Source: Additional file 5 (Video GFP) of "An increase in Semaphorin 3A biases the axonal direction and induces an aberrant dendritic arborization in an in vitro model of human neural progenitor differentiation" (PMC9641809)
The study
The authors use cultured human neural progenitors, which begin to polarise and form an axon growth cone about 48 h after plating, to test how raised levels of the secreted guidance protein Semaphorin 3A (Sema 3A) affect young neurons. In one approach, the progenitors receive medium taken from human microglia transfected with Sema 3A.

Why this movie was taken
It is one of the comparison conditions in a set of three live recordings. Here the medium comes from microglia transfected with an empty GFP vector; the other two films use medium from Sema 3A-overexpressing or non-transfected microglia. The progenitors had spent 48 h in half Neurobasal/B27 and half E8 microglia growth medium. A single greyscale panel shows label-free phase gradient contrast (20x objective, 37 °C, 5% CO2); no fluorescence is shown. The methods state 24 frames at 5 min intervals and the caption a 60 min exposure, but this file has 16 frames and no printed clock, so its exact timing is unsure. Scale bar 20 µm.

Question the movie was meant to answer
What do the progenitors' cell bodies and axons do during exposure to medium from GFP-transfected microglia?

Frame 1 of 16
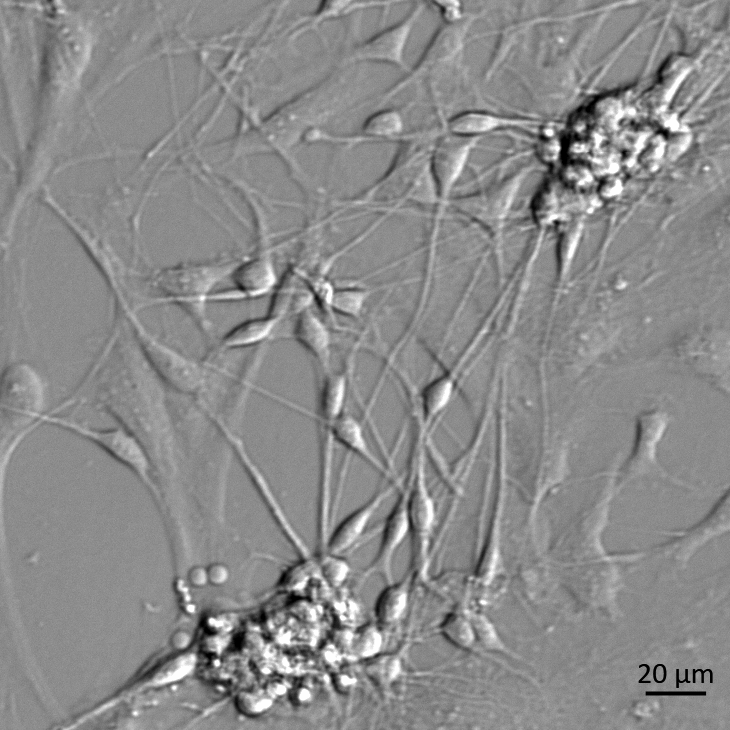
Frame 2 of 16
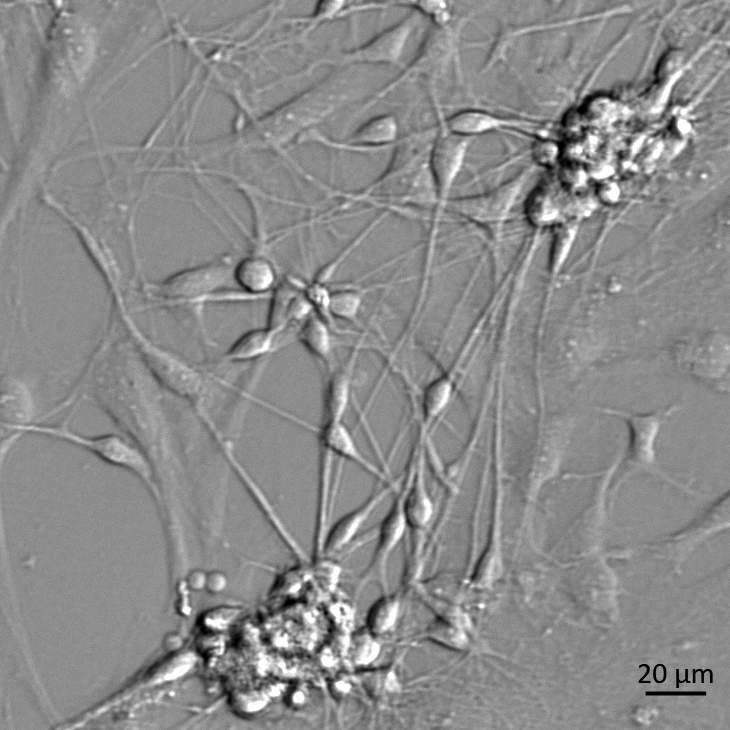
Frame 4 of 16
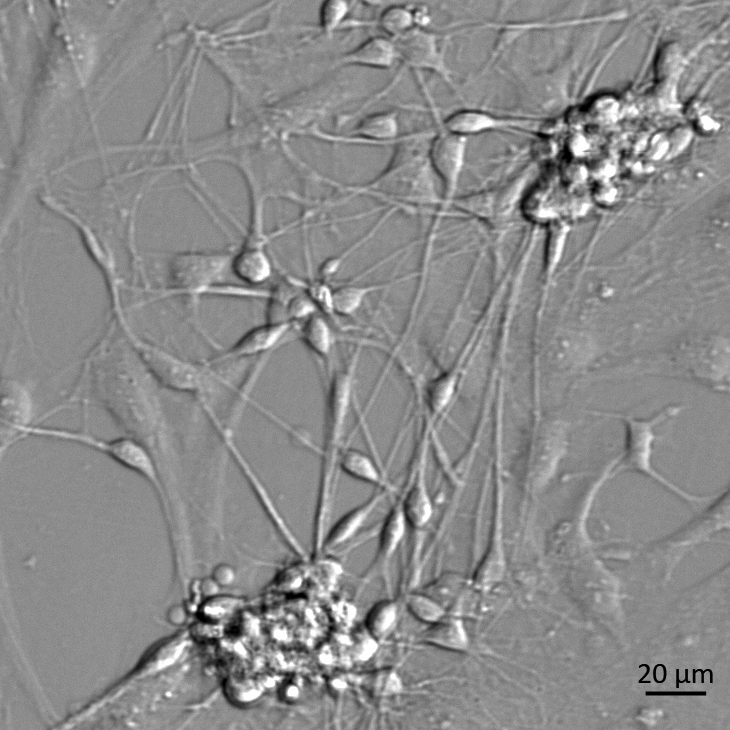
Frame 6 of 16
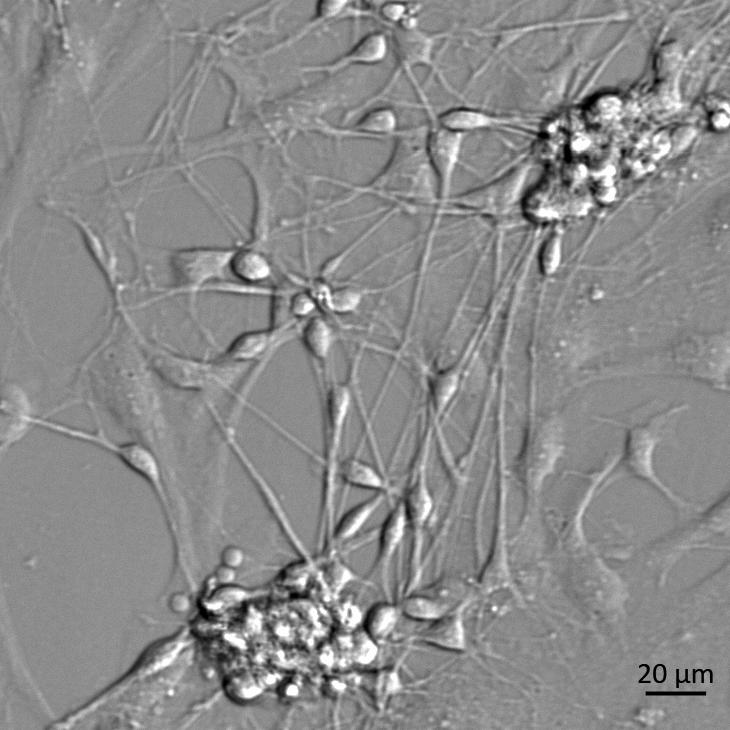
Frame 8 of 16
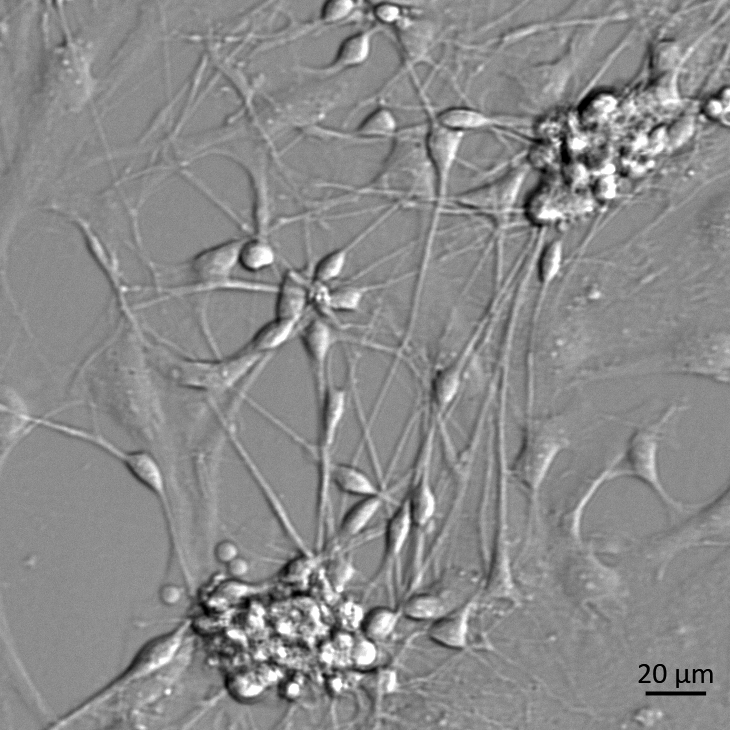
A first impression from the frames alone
Two somata converge on one neurite crossing and stay there in a V, possibly the start of a new cell cluster. Seen: after leaving the central bundle, the sliding soma stops with its tip at a crossing of several thin neurites. A spindle cell that began nearer the lower aggregate moves about 6 µm toward the same crossing, mostly by frame 6. From about frame 8 the two remain there, tips meeting, with little net movement. The notes followed the slider but not its neighbour or the shared stopping point. The central cluster has a similar plan, with somata pointing at one small core. Inference: crossings may trap translocating somata because adhesion and tension converge there, so clusters could grow from network nodes. Coincidence in a crowded network remains possible.

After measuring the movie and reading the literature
Two young neurons meet where nerve fibres cross
In one film, one pair of young human neurons draws together along its own fibres into a V at a fibre crossing and then hardly moves, but 7 of 11 other tracked neurons are about as still, the crossing itself moves, and a nearby star-shaped cell group loses cells, so the film does not show that crossings trap cells.

The test that would decide whether crossings trap cells, pausing time there against elsewhere, could not be run here: too few cells move and too many fibres cross. What follows concerns one pair in one film.

Two somata in the GFP-medium film do come together. One cell (S) slides off the central bundle, tapered process first, and a spindle cell (P) near the lower aggregate moves up toward the same fibre crossing. The distance between their centres falls from 29.4 µm in frame 1 to 12.4 µm in frame 8 and 7.4 µm in frame 16 (read by eye). A speck on bare glass shifts 1.4 µm between frames 1 and 2 and then stays put, so drift does not explain it. One correction: P covers under half its 7.3 µm by frame 6, and the V keeps closing after frame 8.

The trap idea is not supported. The cells' own processes already meet at the crossing in frame 1. The crossing moves 6.4 µm toward the cells. Seven of eleven other tracked somata move 3 µm or less over frames 8-16. The central star of cells, offered as a precedent, sheds one soma while another moves away. One lone slider in Additional file 3 slows with no crossing at its soma. Against my reading, S and P are among the stillest cells tracked, and of three cells that moved and then slowed, two (S and K) ended beside a fibre convergence. I favour ordinary soma translocation (about 70%); contraction, tension and adhesion are untested, and one focal plane cannot prove contact.

Time needs care. Frame differences alternate as expected if every third of 24 frames was dropped, giving 115 min in all (inference). Fig. 4B shows this field in the opposite order: '0 min' matches frame 16 and '60 min' frame 1. If the figure were right, the pair would be separating. The early shift in all three films and taper-first movement favour file order, without proof. Fig. 4B's 'Ctrl' and 'Sema 3A' rows also carry the fields of the oppositely named videos, so no comparison between conditions is safe.

In the passages read, the paper measures soma-to-axon-edge distance and does not mention pairs or crossings. Tension-linked clustering of cultured neurons and mobile axon vertices are already published; PMC3222678 is nearest. Only the ending of this one pair at a crossing is left, which is a small example of a known kind.

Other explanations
1) Crossing holds cells by adhesion/tension and seeds a cluster: about 10%. For: S and P stay to the end; K also ends beside a fibre convergence; S and P are among the stillest cells. Against: 7 of 11 others about as still, the crossing moves, the star group loses cells, no third cell joins the V, though Q and R lie nearby throughout. Pausing test not run.
2) Coincidental overlap at different heights: about 14%. For: many crossings, one focal plane. Against: crossing and both cells shift together, which suggests, but does not prove, a mechanical link. 3D test cannot be run.
3) Display order reversed, so the pair separates: about 6%. For: Fig. 4B labels views matching frame 16 as '0 min', roughly frame 8 as '30 min', frame 1 as '60 min'; Additional file 4 is likewise reversed against the figure. Against: both films have their one large shift between frames 1 and 2; Additional file 3, whose order agrees with the figure, also shifts most at the start, but there the shift fades over several frames. Taper-first movement also fits file order. No clock or metadata settles it.
4) Drift artefact: excluded by the glass speck.

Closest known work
Nearest: PMC3222678 (opened, passages): cultured neurons cluster as neurites fasciculate; its model has a cell exerting more force drag neighbours closer, aiding pairwise adhesion. Same: pairwise approach through neurites. Differs: patterned geometry, 15 h, many cells; no crossings as traps in the passages read. Left as new: only that this 1 pair ended at a crossing.
PMC3904852 (opened, passages): locust neurons; tension along neurites stretched between neurons or bifurcation points, and migration into clusters. Differs: days, invertebrate, no soma halt at a crossing in the passages read.
PMC5478281 (opened, passages): axon network vertices move to equilibrium under adhesion and tension. Same: mobile vertices. Differs: axon shafts, not somata.
PMC6783273 and PMC8129100 (search hits only; not opened): neuron migration and aggregation in culture.

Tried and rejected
Whole-frame correlation for drift: confounded by cell motion and the fixed scale bar, replaced by a glass speck. Moving debris as landmarks: rejected. Automated track of S slipped to its dark edge, so manual positions were used for S, P and the crossing. Central star as a precedent for growth at a node: rejected because it loses cells. Comparing conditions: rejected because file and figure labels conflict. Not run: pausing time at crossings against elsewhere, and any 3D contact test.

